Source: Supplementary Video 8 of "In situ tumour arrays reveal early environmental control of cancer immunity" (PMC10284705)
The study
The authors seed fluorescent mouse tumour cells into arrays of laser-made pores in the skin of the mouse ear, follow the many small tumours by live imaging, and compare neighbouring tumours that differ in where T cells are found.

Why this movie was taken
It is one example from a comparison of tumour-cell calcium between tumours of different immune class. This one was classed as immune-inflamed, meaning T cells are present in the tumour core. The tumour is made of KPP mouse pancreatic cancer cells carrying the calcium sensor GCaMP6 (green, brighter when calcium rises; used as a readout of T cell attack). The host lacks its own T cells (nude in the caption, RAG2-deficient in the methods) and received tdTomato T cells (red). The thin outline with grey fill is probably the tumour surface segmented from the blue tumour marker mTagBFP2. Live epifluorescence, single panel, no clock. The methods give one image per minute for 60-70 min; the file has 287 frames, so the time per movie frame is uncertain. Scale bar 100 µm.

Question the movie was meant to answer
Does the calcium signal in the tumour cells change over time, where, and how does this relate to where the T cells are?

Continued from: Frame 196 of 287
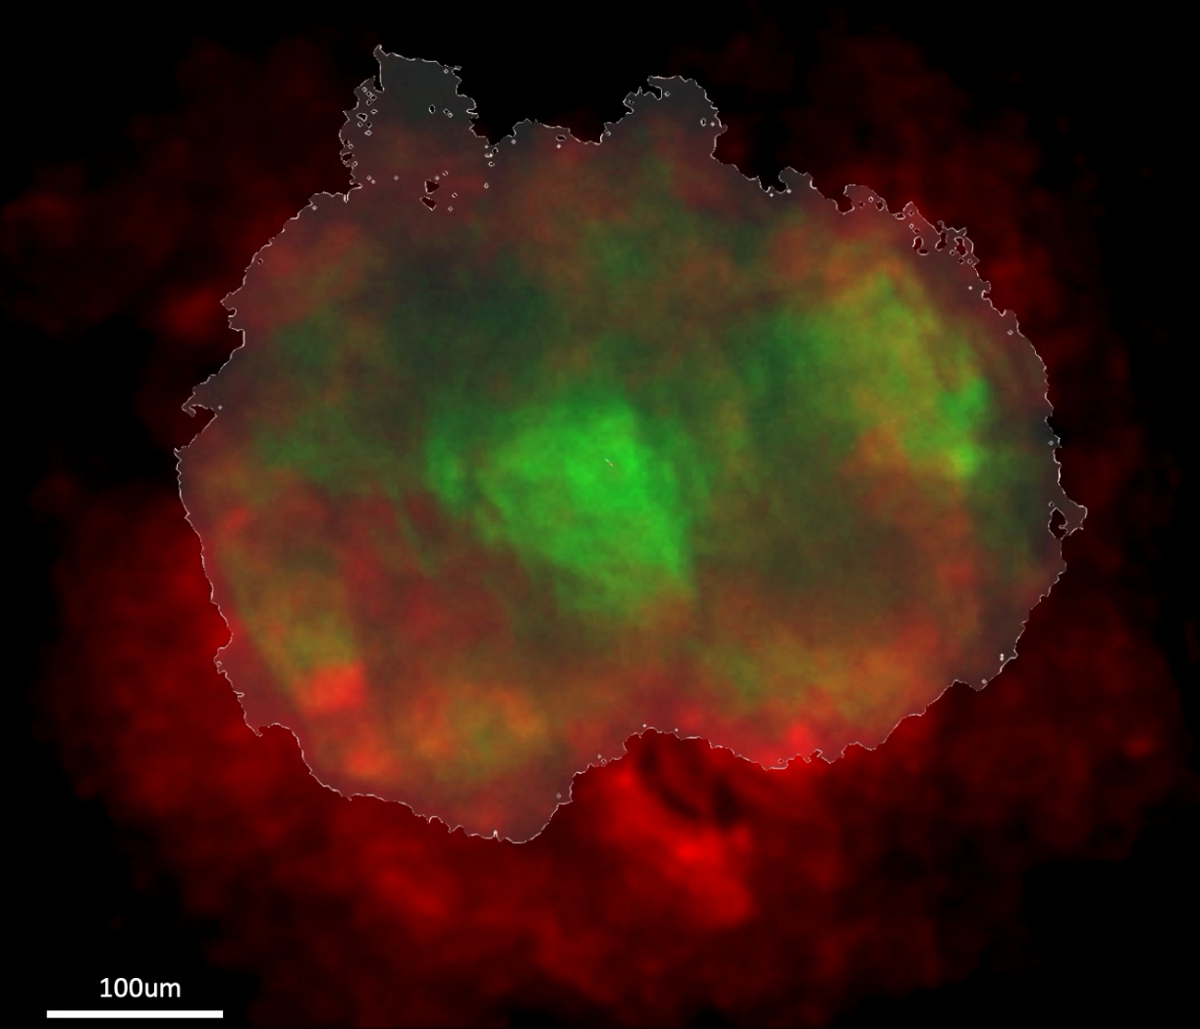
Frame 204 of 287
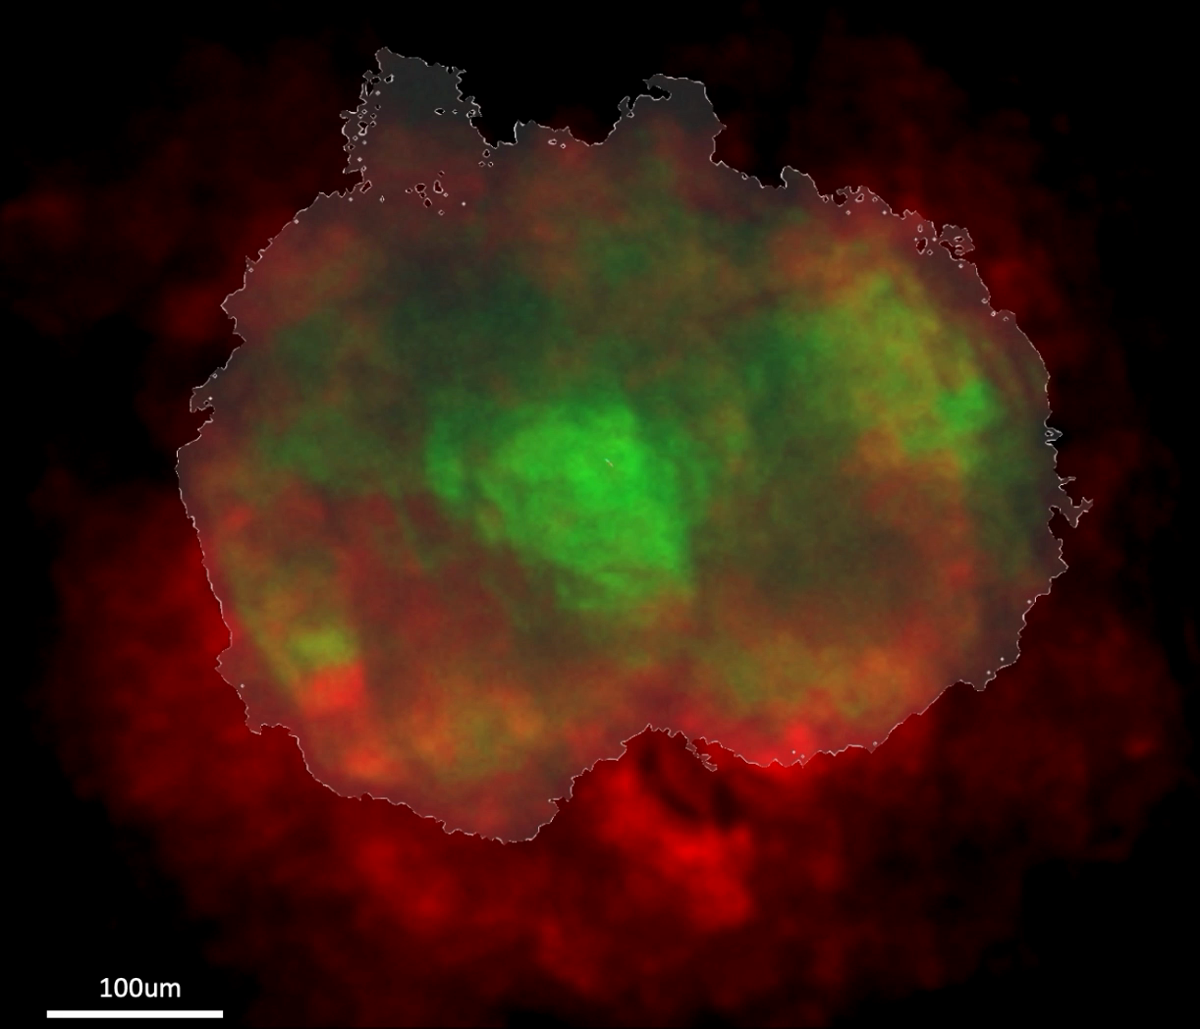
Tumour cells in the marginal lobe opposite the flank patch raise their calcium right beside a compact group of T cells. A GCaMP6 focus about 20-27 µm across, perhaps a few cells, rises by about a third at frame 204, its centre about 25 µm from that of the tdTomato group. Fine streaks at the core's lower edge sharpen at the same step, so focus may contribute. However, the neighbouring T cell group barely changes, which makes unmasking by shifting T cells less likely here.

The T cell group had already brightened without a calcium response, and the rise follows, making this one of the better candidates for a perforin hit. Contact is still unresolved, and spontaneous release fits too.

At the flank patch's lower corner, the cells stay bright through frame 203 and have mostly dimmed at frame 204, consistent with calcium clearance or sensor loss. As they dim, another focus brightens about 30 µm away, toward the outer margin, so a neighbouring cell has probably taken its turn. Both changes fall within a single recorded step, so their order and speed are unknown.

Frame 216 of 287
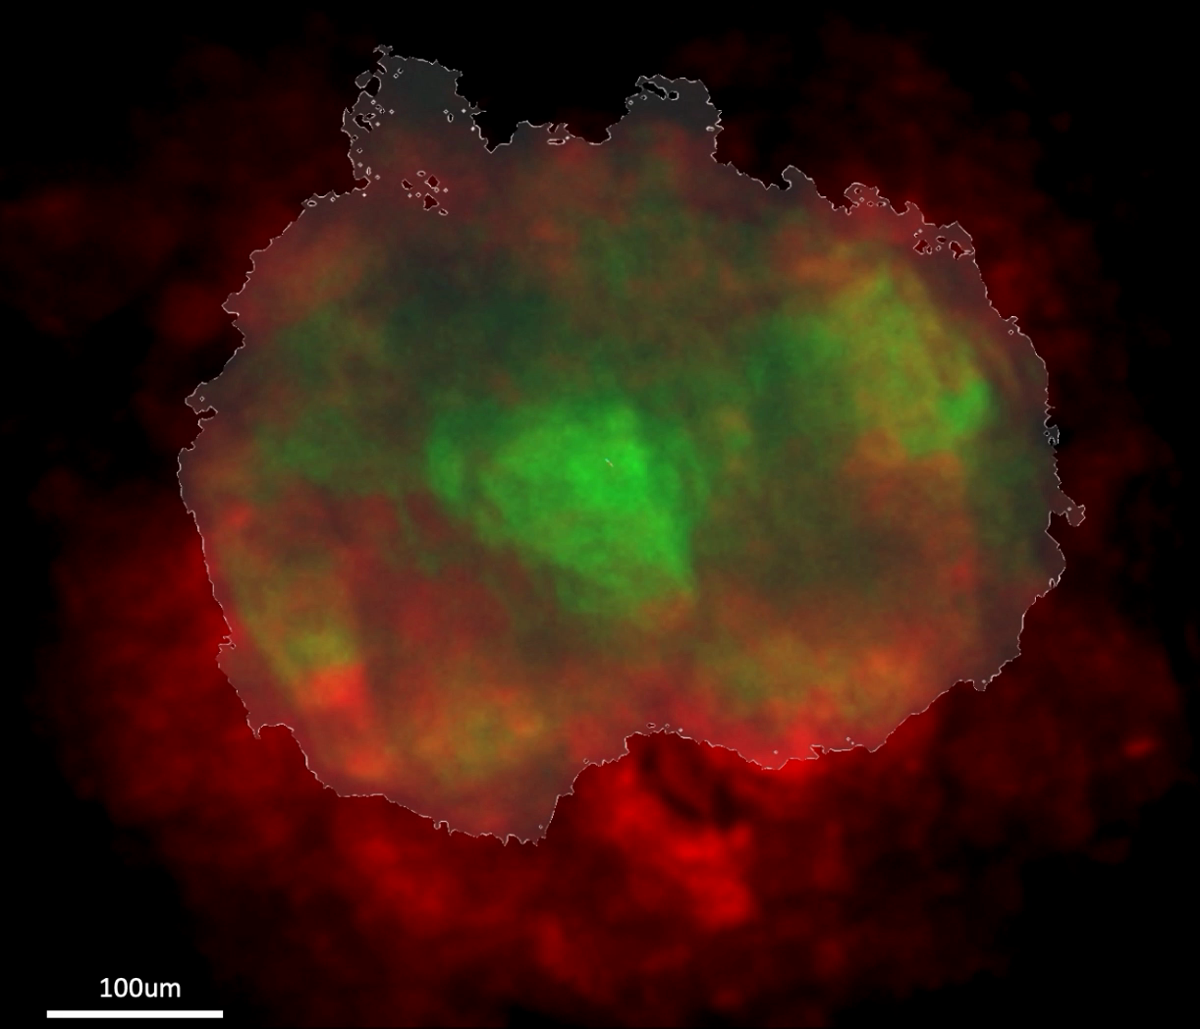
The tumour cells beside the compact T cell group in the marginal lobe raise their calcium further, then bring it partly down. Their GCaMP6 focus holds through frame 211, is brighter and broader at frame 212, about 50% above its level before the rise, and has clearly weakened by frame 216, without disappearing. A rise kept up over two recorded images, then a fall, fits calcium entry that stops while pumps clear the cytosol. After a sublethal perforin hit, membrane repair would end the entry in this way, but spontaneous signalling or sensor leaking from a dying cell could look similar.

Fine streaks at the core's lower edge already soften at frame 212, when the focus is brightest, so a focus change does not account for this rise. The adjacent tdTomato group stays compact and bright throughout. The T cells' persistence as calcium falls shows that their presence nearby does not by itself keep the signal high.

At frame 212 tissue between the core and the flank also brightens weakly and broadly, over 70 µm or more, in an area of weak T cell signal; many cells or deep ones could be involved. The core and the flank's outer corner keep their bright GCaMP6 signal.

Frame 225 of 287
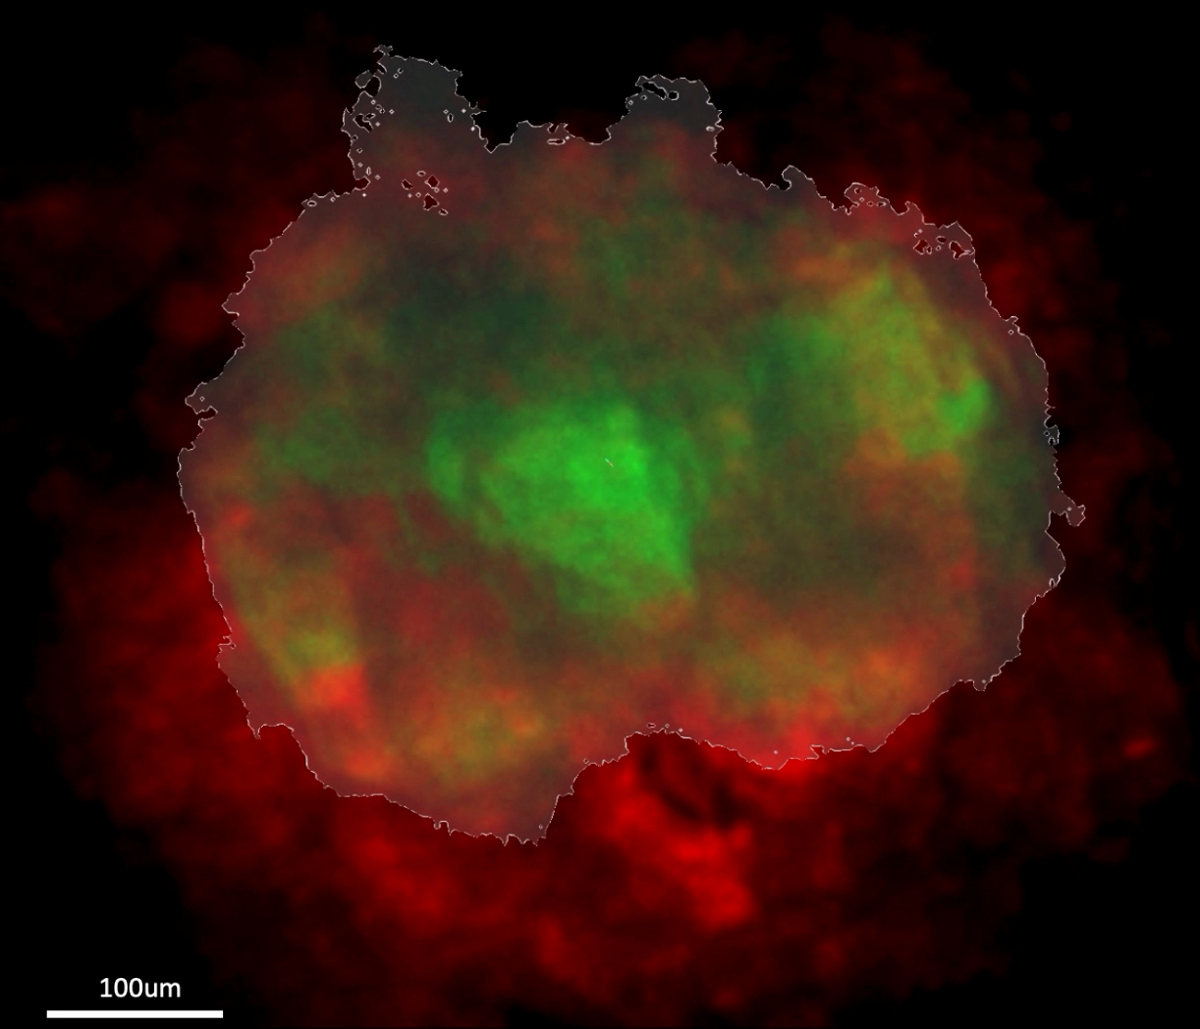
Nothing new can be said about the system here: these movie frames hold the same recorded image as frame 216, so no biological time has visibly passed. The tumour cells beside the compact T cell group are therefore still at the one partly lowered GCaMP6 level seen there, with the tdTomato T cells next to them. Whether their calcium has levelled off, is still falling or is about to rise again is unknown. The remaining signal could be baseline sensor fluorescence from these and overlying cells, or a small calcium elevation that persists. The unchanged picture should not be read as a pause in attack or signalling.

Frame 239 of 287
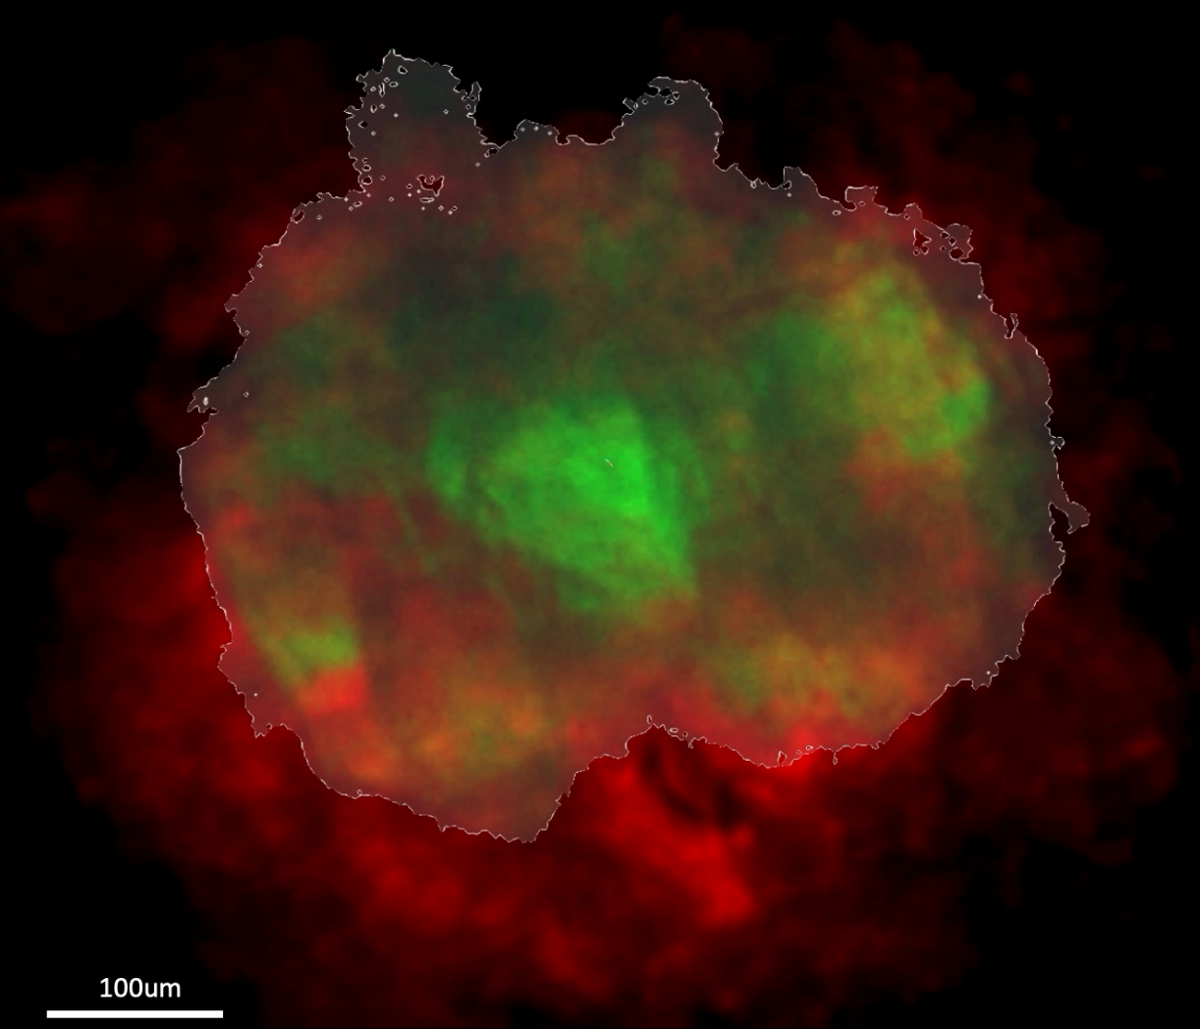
Tumour cells fire at several sites in turn, one of them beside the compact T cell group. First, a focus about 25 µm across inside the flank patch brightens by about 15% at frame 226 and fades by frame 231; the flank's texture sharpens too, so focus may contribute. Then, between the core and the margin opposite the cuff, a narrow GCaMP6 streak about 35-40 µm long appears at frame 231 and is gone by frame 239, within one recorded image. One stretched cell, or two or three in a row, would fit. It lies about 20 µm from the cells that fired at frame 62, where T cell signal is weak, so renewed spontaneous firing is at least as likely as a perforin hit.

As it ends, the marginal-lobe cells about 25 µm from the compact T cells brighten again, by about a quarter. This second rise suits repeated hits by a T cell that stayed in place, but also repetitive spontaneous signalling. Smaller rises appear at the same step inside the core and at the T cell-rich margin below the flank. Texture in the core hardly changes and the T cell group is steady, so a focus change explains this step poorly. Cells with strong and weak T cell signal around them thus rise together.

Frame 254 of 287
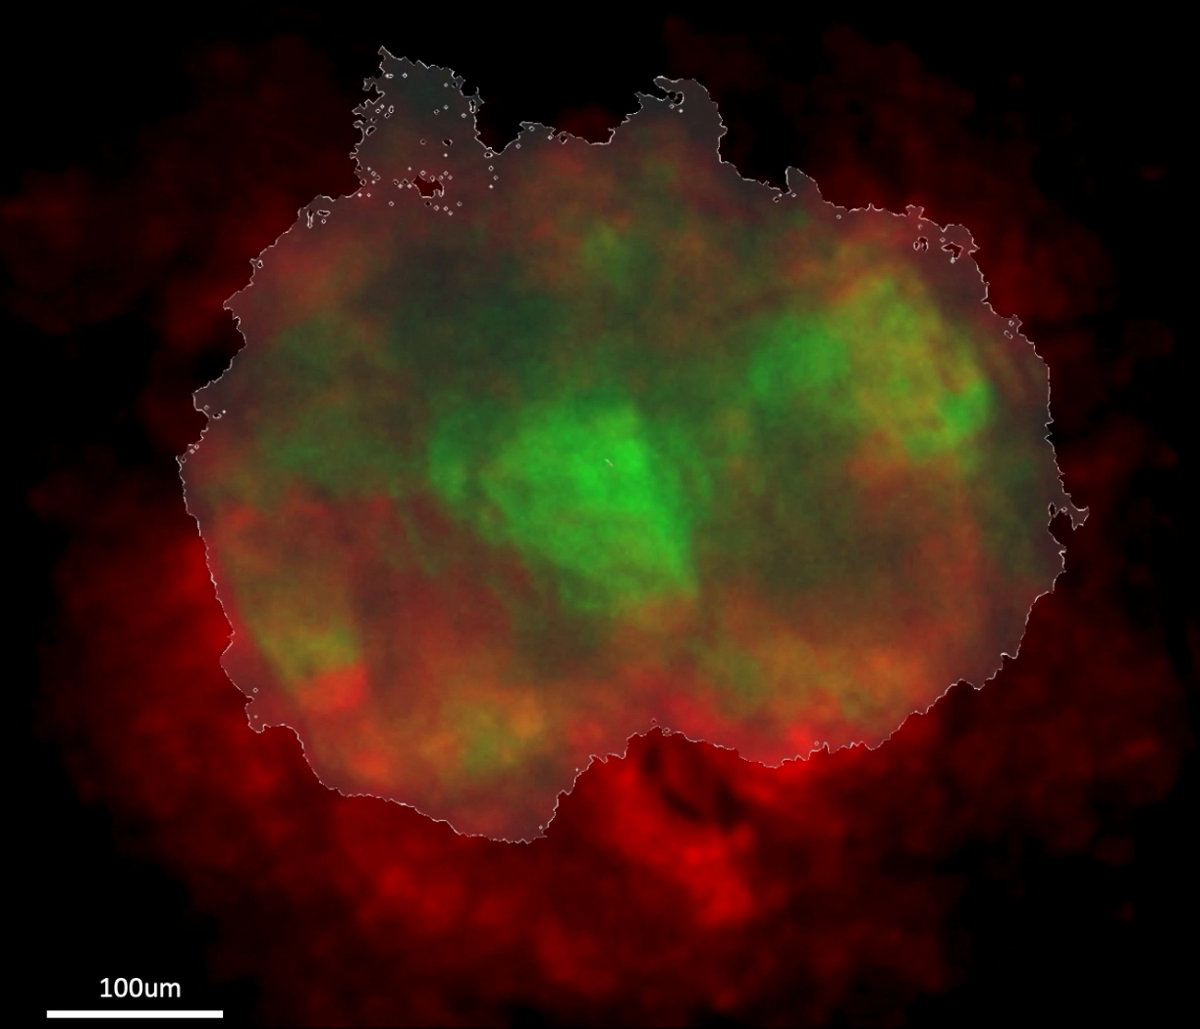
A group of tumour cells on the inner side of the flank patch, facing the core, probably raises its calcium in two steps. GCaMP6 there is steady through frame 247, strengthens slightly at frames 249-251, then brightens clearly by frame 254 over about 50-60 µm. That is wider than most earlier foci, so several cells are probably involved, though scattered light from fewer deep cells could spread similarly. The adjoining flank and its bright outer corner hardly change, arguing against a focus shift as the main cause.

tdTomato T cell signal is weak over these cells but overlaps the flank beside them. Perforin from a few unseen T cells is possible, as is ATP or spontaneous release; no T cells visibly gather.

In the marginal lobe, the cells beside the compact T cells lose their renewed rise from frame 249, while the T cells remain. A second rise and fall suits repeated sublethal hits or repetitive signalling, although slight softening of the T cell patch leaves room for a focus contribution.

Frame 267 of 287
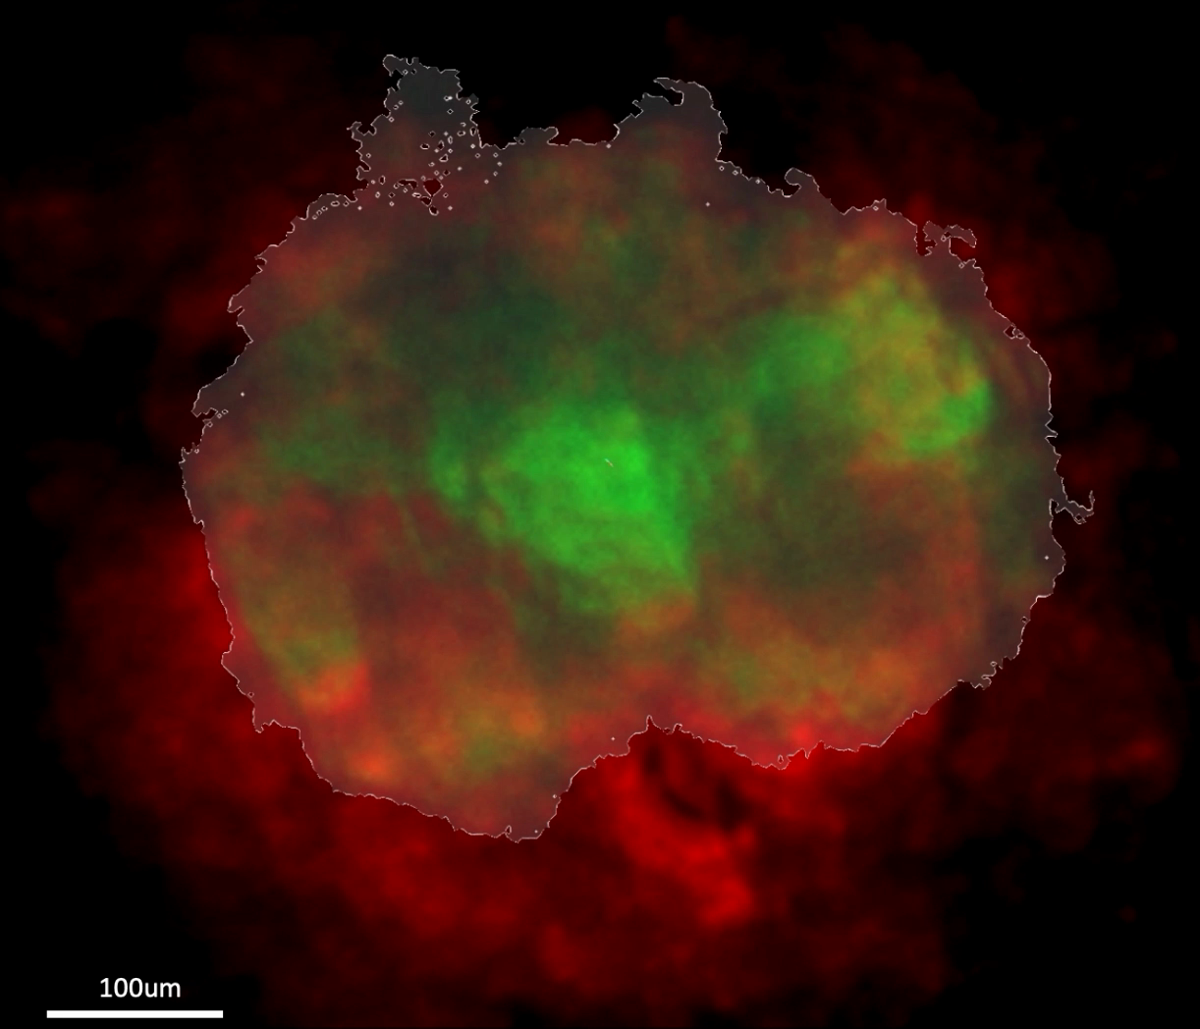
The tumour cells on the inner side of the flank patch keep gaining calcium a little longer, then start to clear it. Their GCaMP6 signal is slightly higher at frame 263 than at frame 254 and falls by about a third of its rise at frame 267. The rise has therefore lasted several recorded images, which fits prolonged or repeated entry in a group of cells better than one brief perforin hit. Cells in a small focus toward the margin opposite the T cell cuff, about 25 µm across and already bright at frame 254, lose their signal at the same step. So do cells in the T cell-rich marginal lobe that had risen by about 15% by frame 254. Calcium pumping after entry or release stops would explain all three. Fine texture hardly changes, so a focus shift is not the obvious cause, and their shared timing may only reflect sparse sampling.

The compact tdTomato group in the marginal lobe keeps its brightness at frame 267; it looks less distinct because GCaMP6 signal beside and over it changes, so the T cells do not appear to disperse. The tumour cells beside them are dimmer than at frame 254, with no new calcium rise, and the core stays bright.

